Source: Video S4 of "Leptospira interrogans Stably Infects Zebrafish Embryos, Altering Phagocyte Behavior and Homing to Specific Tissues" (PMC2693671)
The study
The authors inject roughly 10 to 100 Leptospira interrogans (serovar Copenhageni), the spirochete bacteria that cause leptospirosis, into wild-type AB zebrafish embryos about 30 hours after fertilization, by the caudal vein or the hindbrain ventricle. The embryos are transparent and have innate but not adaptive immunity, so host cells and bacteria can be watched in the living animal.

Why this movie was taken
It is part of the description of embryos 24 hours after infection. It is a single-panel, grey-scale widefield DIC (transmitted light) view of phagocytes in the blood flow; no fluorescence is shown. White arrows in the first frame point to two cells. The matching still figure is probably of the caudal vein after intravenous injection, but the movie caption does not state the site or route, or whether the bacteria were stained with SYTO 83. There is no clock, and the frame interval is not given. Scale bar 20 µm.

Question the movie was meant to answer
What do phagocytes in the circulation look like a day after infection, and what, if anything, moves or changes inside them?

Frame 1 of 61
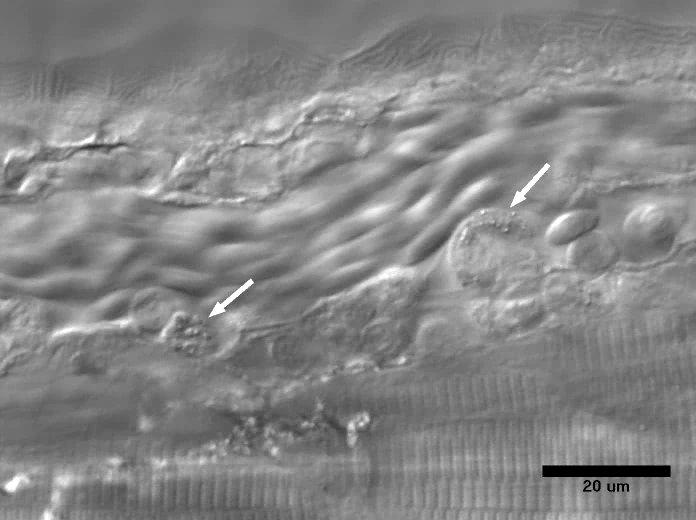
Blood is flowing through a vessel in the embryo's tail, probably the caudal vein, and two phagocytes sit at its wall, out of the main stream. Erythrocytes pass fast enough to smear into streaks along the lumen, so the heart is still driving circulation a day after infection. A few smooth, oval cells, probably red cells, stay sharp in a sheltered pocket beside the larger phagocyte, where flow must be slow. Cross-striated trunk muscle flanks one side of the vessel, its sarcomeres in register, and thin tissue toward the fin fold flanks the other.

At this age, macrophages and neutrophils provide cellular defence. In zebrafish generally, macrophages clear bacteria from blood, holding onto endothelium and enclosing prey in phagosomes that fuse with lysosomes. The larger arrowed cell, about 14 µm across, fits a macrophage: its refractile granules lie in a peripheral crescent around a broad, smoother interior, perhaps a large vacuole or the nucleus. The smaller, about 8 µm, is packed with coarse granules and could be a neutrophil or a loaded macrophage.

DIC shows refractive differences, not identity, so these granules may be lysosomes, secretory granules or bacterial remains. The movie can test whether they move, and whether that motion looks like jostling, transport or swimming spirochetes.

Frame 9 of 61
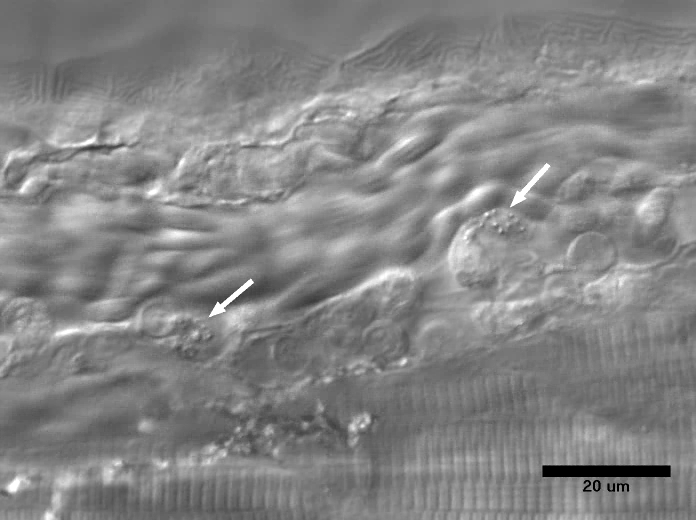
The larger phagocyte yields briefly to passing blood and recovers without losing its hold on the wall. A red cell lies against its exposed shoulder at frame 4, the outline there flattens into a slope for about four frames, and it is rounded again by frame 9. That fits a soft cell attached on its sheltered side, although an overlapping red cell could mimic part of the dent.

Its refractile granules jostle but keep their overall pattern: a few just beneath the crown, a second row below them and a cluster at the shoulder can be recognised from start to end. Small, confined steps fit vesicles moving in crowded cytoplasm, with buffeting by red cells perhaps adding to them. The smooth interior stays largely free of granules. No granule has the long, thin form of a free leptospire, though digested or coiled bacteria could look granular.

In the smaller phagocyte, the packed granules change their arrangement plainly beside a smoother round body, perhaps its own nucleus-containing region or a neighbour; a change of focal depth could contribute.

The pocket is less sheltered than I suggested: one round cell stays, but its neighbours are repeatedly replaced.

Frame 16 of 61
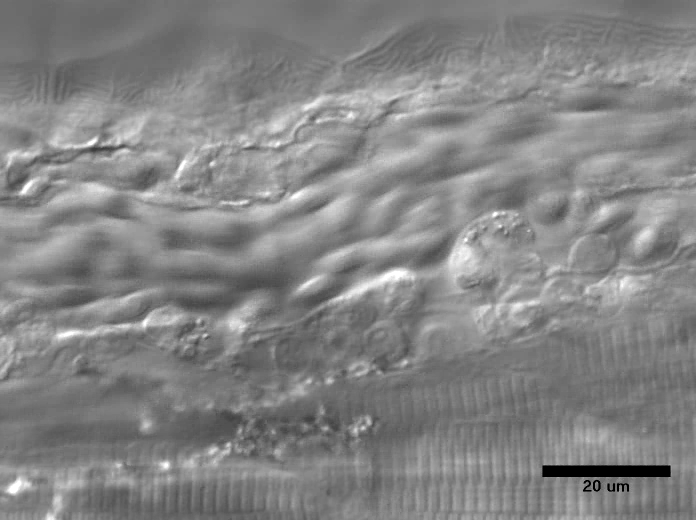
The larger phagocyte holds its granules in one compartment, the cytoplasm beneath its blood-facing membrane, and they jostle there without being redistributed. The rows under the crown and the cluster at the shoulder keep nearly the same relative positions, while single granules make small, back-and-forth steps. That fits vesicles confined in crowded cytoplasm, perhaps with short motor-driven steps. Because the granules do not enter the smooth interior, something probably excludes them, such as a nucleus or a large vacuole. None lengthens or swims like a leptospire, though DIC cannot show whether they hold digested bacteria.

The cell's position barely changes as red cells stream past, so its attachment holds and it is not visibly crawling. For about three frames (12 to 14) a fine oblique line spans the gap between it and the round cell in the pocket, then disappears; it could be a short-lived membrane process or the edge of a passing red cell.

In the smaller phagocyte, the granules rearrange within their clump and the smooth body stays beside them, so the two are probably parts of one cell or firmly attached neighbours. The round cell in the pocket also stays while others are swept by, so it is probably stuck or adherent.

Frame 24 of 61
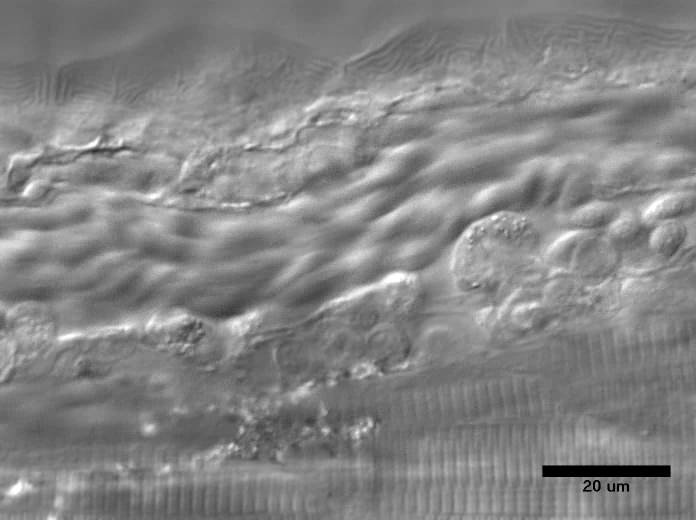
The larger phagocyte yields again to passing red cells, then recovers its rounded shape without losing its hold on the wall. Its blood-facing flank looks flattened at about frames 21 and 22 as red cells squeeze past, and it is smoothly rounded again by frame 24. A second dent that recovers fits a soft cell with an elastic actin cortex, although a red cell overlapping its edge could mimic it.

Its granules keep jostling beneath the exposed membrane, and the shoulder cluster now reaches slightly farther down that flank. A smaller group near the opposite end moves less, so mobility may differ within the cytoplasm. No granule visibly swims or elongates.

The smaller phagocyte's contents change more. Its granules gather toward the blood and uncover a smooth round body within the same outline, which favours a single cell with an exposed nucleus or vacuole, though focus may contribute.

In the pocket, a second cell lodges at frame 17 between the phagocyte and the persistent round cell and is still there at frame 24, drawn to a point where it meets the phagocyte. It is probably a red cell caught in slow flow, perhaps sticking at that tip. A cell farther along shows a round inner body, probably the nucleus that fish erythrocytes retain.

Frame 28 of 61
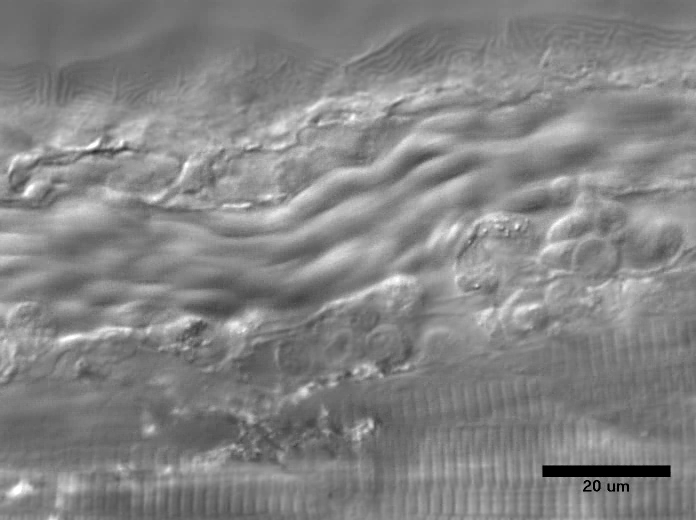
The larger phagocyte is deformed again but keeps its grip. Its outline stays rounded for most of the interval, then its upstream or downstream shoulder (flow direction cannot be read here) flattens at frames 27 and 28 as red cells crowd against it, and a sharp crease appears along that edge. The repeated flattening supports a soft, yielding cortex under load, though an overlapping red cell could still draw the crease.

Most granules under the crown hold their places, while those at the shoulder are squeezed into a narrow line along the crease. Two granules near the sheltered side of the crown come together and then look like one larger granule; fusion and simple overlap would look the same. The group at the opposite end moves less. Still nothing swims like a spirochete.

In the smaller phagocyte, one refractile granule leaves the clump and moves out over the smooth round body, about 2 µm over four frames and always away from the blood. A steady course like that is more suggestive of transport than of jostling.

Red cells resolve as separate ovals near the phagocyte, then blur into long streaks in the lumen, so local speed varies, probably with the heartbeat. In the pocket, the pointed oval cell and the round cell both stay while others pass.

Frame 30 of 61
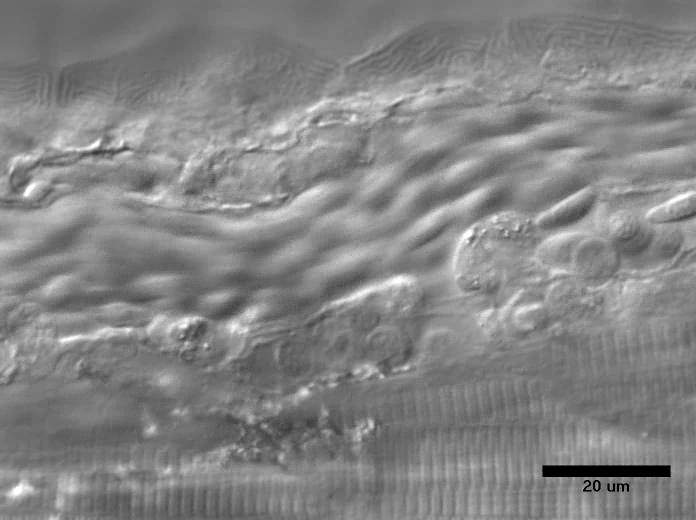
The larger phagocyte fills out again after its shoulder was flattened. The creased shoulder becomes a smooth, rounded edge within two frames, and the cell has not shifted its footing. That fits elastic recoil of the actin cortex once the red cells beside it moved on; with no known frame interval the speed cannot separate recoil from an active change of shape. Blood in the lumen does not clearly slow at the same time, so the release is probably local.

Its granules largely keep their arrangement under the crown, and those that lay along the crease regroup into a compact cluster at the rounded shoulder, as expected if cytoplasm there had been squeezed and then released. The group at the opposite end stays nearly in place, and nothing swims or elongates.

In the pocket, some neighbours have been swept away, but the round cell remains and the oval cell stays wedged between it and the phagocyte, still drawn to a point. In the smaller phagocyte, the granule that left the clump now lies alone over the smooth body and has moved slightly farther from the blood, so its motion is continuing in the same direction.

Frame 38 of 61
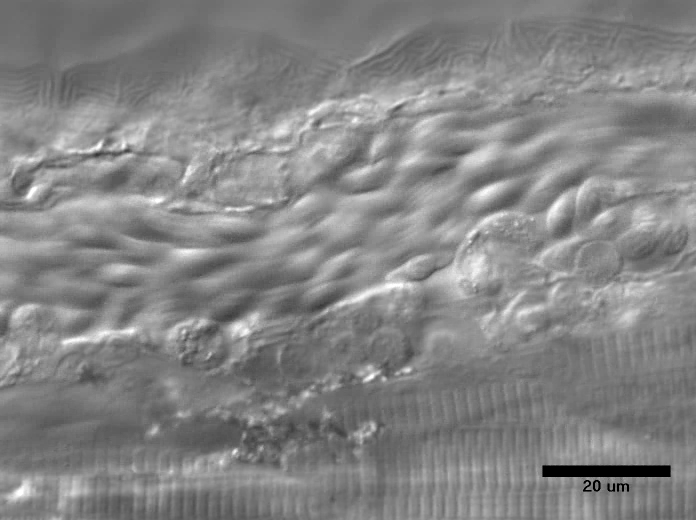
The larger phagocyte keeps its hold while blood loads its flank where it meets the neighbouring bulge of the vessel wall. Red cells press into that notch repeatedly, and the flank slopes at about frames 33 to 35, then rounds again. By the end a red cell lies in the notch, drawn to a thin point against the phagocyte, probably stretched by flow around a brief contact. A fine phagocyte process is possible, but one appearance cannot establish it.

The phagocyte's crown granules form a thinner arc that ends in a persistent cluster at the loaded shoulder, still avoiding the smooth interior. The group at the opposite end stays distinct, with two granules now stacked beside a small rounded body, so it too rearranges a little.

The smaller phagocyte's granules come to line one side of its smooth round body, probably the nucleus, giving a rounder outline. The lone granule keeps drifting away from the blood, about 1 µm farther, and stays apart from the rest. A slow focus change could expose more granules but would not carry one granule steadily sideways.

In the pocket, the oval cell stays beside the round one, so at least two cells are lodged there. No swimming spirochete is visible.

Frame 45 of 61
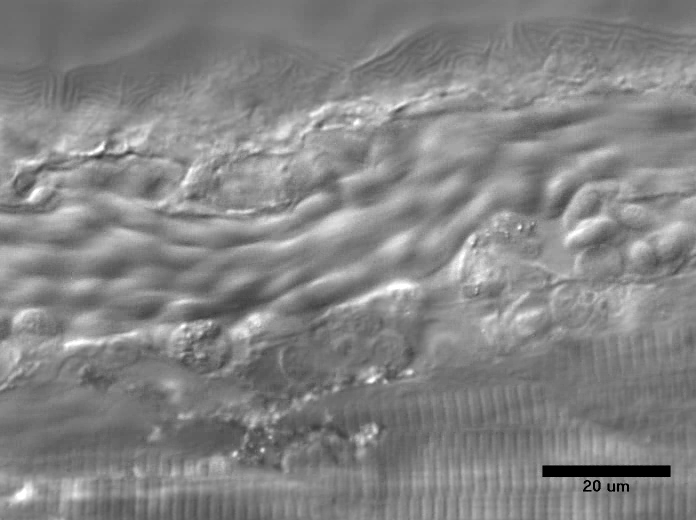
The larger phagocyte stays anchored while its granules move out of the thin arc into a deeper, looser band beneath the blood-facing membrane. Small granules rearrange over several frames, while larger ones, at the shoulder and on the sheltered side, can be followed in nearly the same place. That again fits jostling in fluid cytoplasm with perhaps brief motor-driven steps. They still avoid the smooth interior. The group at the opposite end changes its arrangement but not its location. Nothing elongates or swims.

The pointed cell in the notch is gone by the next frame, favouring a passing red cell over a phagocyte process. Others follow it, and the loaded flank slopes and rounds again.

In the smaller phagocyte, the lone granule reaches the far rim of the smooth body by about frame 43 and then blends into that rim. It has travelled nearly 4 µm since leaving the clump, with little backtracking, so directed transport around the nucleus or a vacuole is plausible. The other granules stay gathered on the opposite side.

In the pocket the round cell persists, but at frame 40 the oval neighbour washes away. An oblique thin strand is then visible from the phagocyte's base down to the pocket floor, starting where the oval cell's tip had touched. It could be a phagocyte process, or endothelium seen edge-on.

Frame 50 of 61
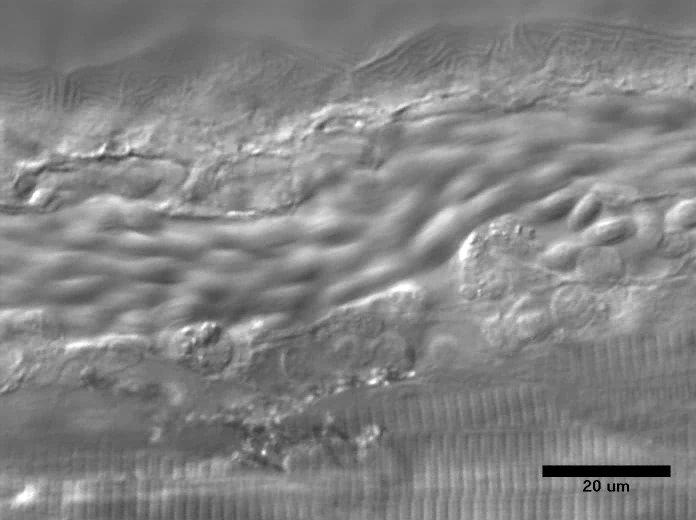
The larger phagocyte keeps its grip as the blood-facing flank slopes under passing red cells, then rounds up again, repeating the soft, recoverable deformation seen before. Its crown granules keep much of their layout around the granule-poor interior, including a conspicuous pair on the sheltered side, and move in small steps without a sustained run. At the end a refractile crescent appears along the shoulder, outside the granules, where there was none one frame earlier; it is more likely a membrane bulge or a red cell pressed there and bending the light than granules packing together. The basal group loosens a little into a short string beside a small rounded body, and no granule swims or elongates.

In the smaller phagocyte, coarse granules now cluster on the blood-facing side, leaving a smoother region beneath that is probably the nucleus or a vacuole. This strengthens the case for mobile contents, though a small focus shift could add to it.

The pocket almost empties around the persistent round cell, then refills with red cells, some seen edge-on as narrow ovals, so they tumble as they pass. That cell's hold through the washout supports adhesion. The thin strand beside the phagocyte also persists, so it is not the edge of a passing cell.

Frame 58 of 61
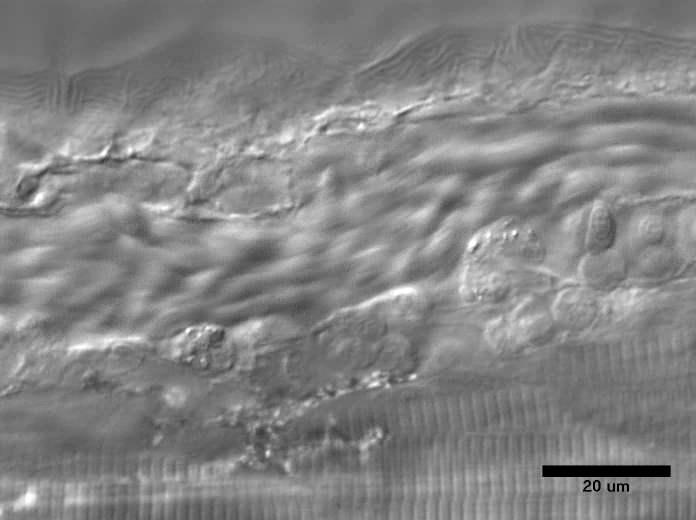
The larger phagocyte stays anchored while the refractile crescent on its loaded shoulder persists for about five frames and then vanishes, leaving in view the compact granule cluster that had lain beneath it. A passing bulge of membrane, or a red cell held there briefly, fits this better than a rim of granules breaking up. The crown granules do rearrange, and more than before: small ones shuffle between crown and shoulder, and two become conspicuously refractile, perhaps by grouping or by a slight focus change. The shoulder slopes under passing red cells late on but does not give way. The basal granules shift by small steps around a small rounded body without leaving the base, and nothing swims or elongates.

With the pocket nearly cleared midway, the thin strand beside the phagocyte appears to widen into the cell's smooth base. That makes a trailing process or tether more plausible, though endothelium beneath it could look the same.

The smaller phagocyte keeps its granules clustered toward the blood.

The persistent round cell again survives the washout. Red cells then return slowly enough to resolve, one edge-on beside it with an inner oval, probably the nucleus that fish erythrocytes retain, which supports their identification.

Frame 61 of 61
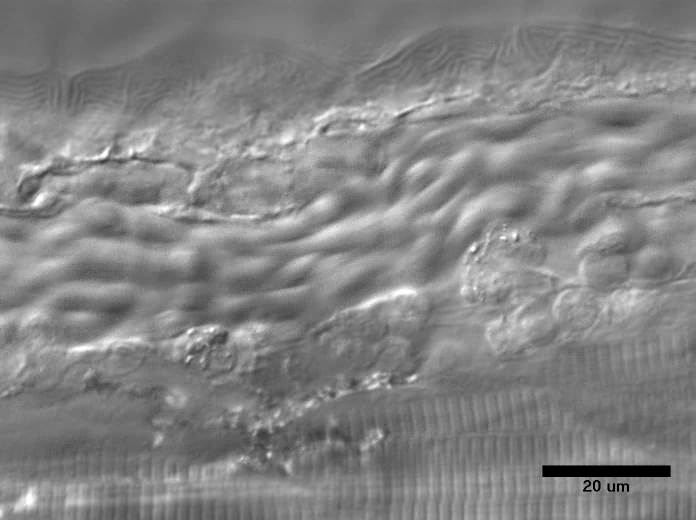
The larger phagocyte ends the movie still anchored, with its granules still shuffling. The granules under the crown and shoulder shift by about a granule's width. In the last frame some form a short beaded row slanting in from the membrane, just as a red cell crosses the crown. Vesicles lined up along a microtubule or a crease pressed into the cortex could both produce that row, and one frame cannot separate them. The basal group barely moves. The cell's smooth base keeps tapering into the thin strand along the pocket floor, which modestly favours a tether over endothelium alone.

The smaller phagocyte's granules spread from a compact clump around a smooth round region, probably its nucleus, so its contents also rearrange.

The pocket's round cell holds while red cells above it change orientation or are replaced every frame; another cell beside it stays for these few frames.

Across the movie, both phagocytes stay put with mobile granules. Those granules typically step about 0.2 µm per frame, roughly twice the apparent motion of fixed tissue nearby, and no swimming spirochete is visible. DIC alone cannot show whether the granules contain Leptospira.

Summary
Two granule-laden phagocytes hold their places at the vessel wall, probably in the caudal vein, while the heart keeps red cells streaming past. No frame interval is given, so times are frame numbers. The larger cell, probably a macrophage, bulges into the lumen and stays anchored from frame 1 to 61, apart from a drift of about 3.5 µm shared with the surrounding tissue. Its granules jostle in the outer cytoplasm around a smooth interior. They keep a recognisable pattern over frames 1 to 16 and are gradually rearranged later, most of all between frames 50 and 58. A basal group moves less but also reorganises. The exposed flank flattens and rounds up repeatedly (near frames 4, 21, 28 and 33), fitting a soft, elastic cortex, although overlapping red cells could mimic this. The smaller phagocyte's granules rearrange throughout, and one travels nearly 4 µm away from the clump (frames 24 to 43). In other work, a labelled macrophage sat immobile in the caudal vein lumen while another could be pulled along (PMC4802177). No uptake was seen here.

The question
The movie answers the question partly. It shows clearly that the arrowed cells are rounded, packed with refractile granules and held at the wall rather than carried along. It also shows that granules move inside both cells: a typical step is about 0.2 µm per frame, against 0.1 µm of apparent motion in fixed tissue. Most of the motion is short shuffling, and one granule in the smaller cell keeps a steady course. Nothing swims or has the thin form of a leptospire; a free one is resolved as a thin thread in a companion DIC movie (Video S1), but bacteria packed in vesicles might not be. The plane of focus changes slowly throughout, so gradual changes in what is visible are less certain than frame-to-frame steps. DIC cannot show whether the granules are lysosomes, secretory granules or digested Leptospira, and the movie has no uninfected control, so the motion cannot be attributed to infection. The cell types also remain unproven.

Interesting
1. One refractile granule in the smaller phagocyte leaves the clump and crosses to the far rim of a smooth round body, 3.7 µm net (frames 24–43), while its neighbours shuffle. It may be carried along a microtubule past the nucleus, or pushed by flowing cytoplasm. High confidence in the path, low in the cause. Film at a known high rate with lysosome and microtubule labels, with and without nocodazole, in infected and uninfected embryos.

2. A thin strand runs from the larger phagocyte's base to the pocket floor (clear from frame 40 on). It appears where the tip of a lodged oval cell had touched. It could be a tether resisting flow, membrane drawn out by that cell, or endothelium coming into focus. Low to moderate confidence. Image mpeg1-labelled macrophages with kdrl-labelled endothelium in three dimensions, then cut the strand by laser.

3. Cells lodge in the pocket beside the phagocyte: a round one for the whole movie (frames 1–61) and an oval one, pointed toward the phagocyte, for frames 17–39. They are probably erythrocytes and may be adherent, held before engulfment, or trapped by slow flow. The oval one left without being engulfed. High confidence that they persist, low for the cause. Use gata1-labelled red cells, follow them longer, compare uninfected embryos and stop the heart briefly.

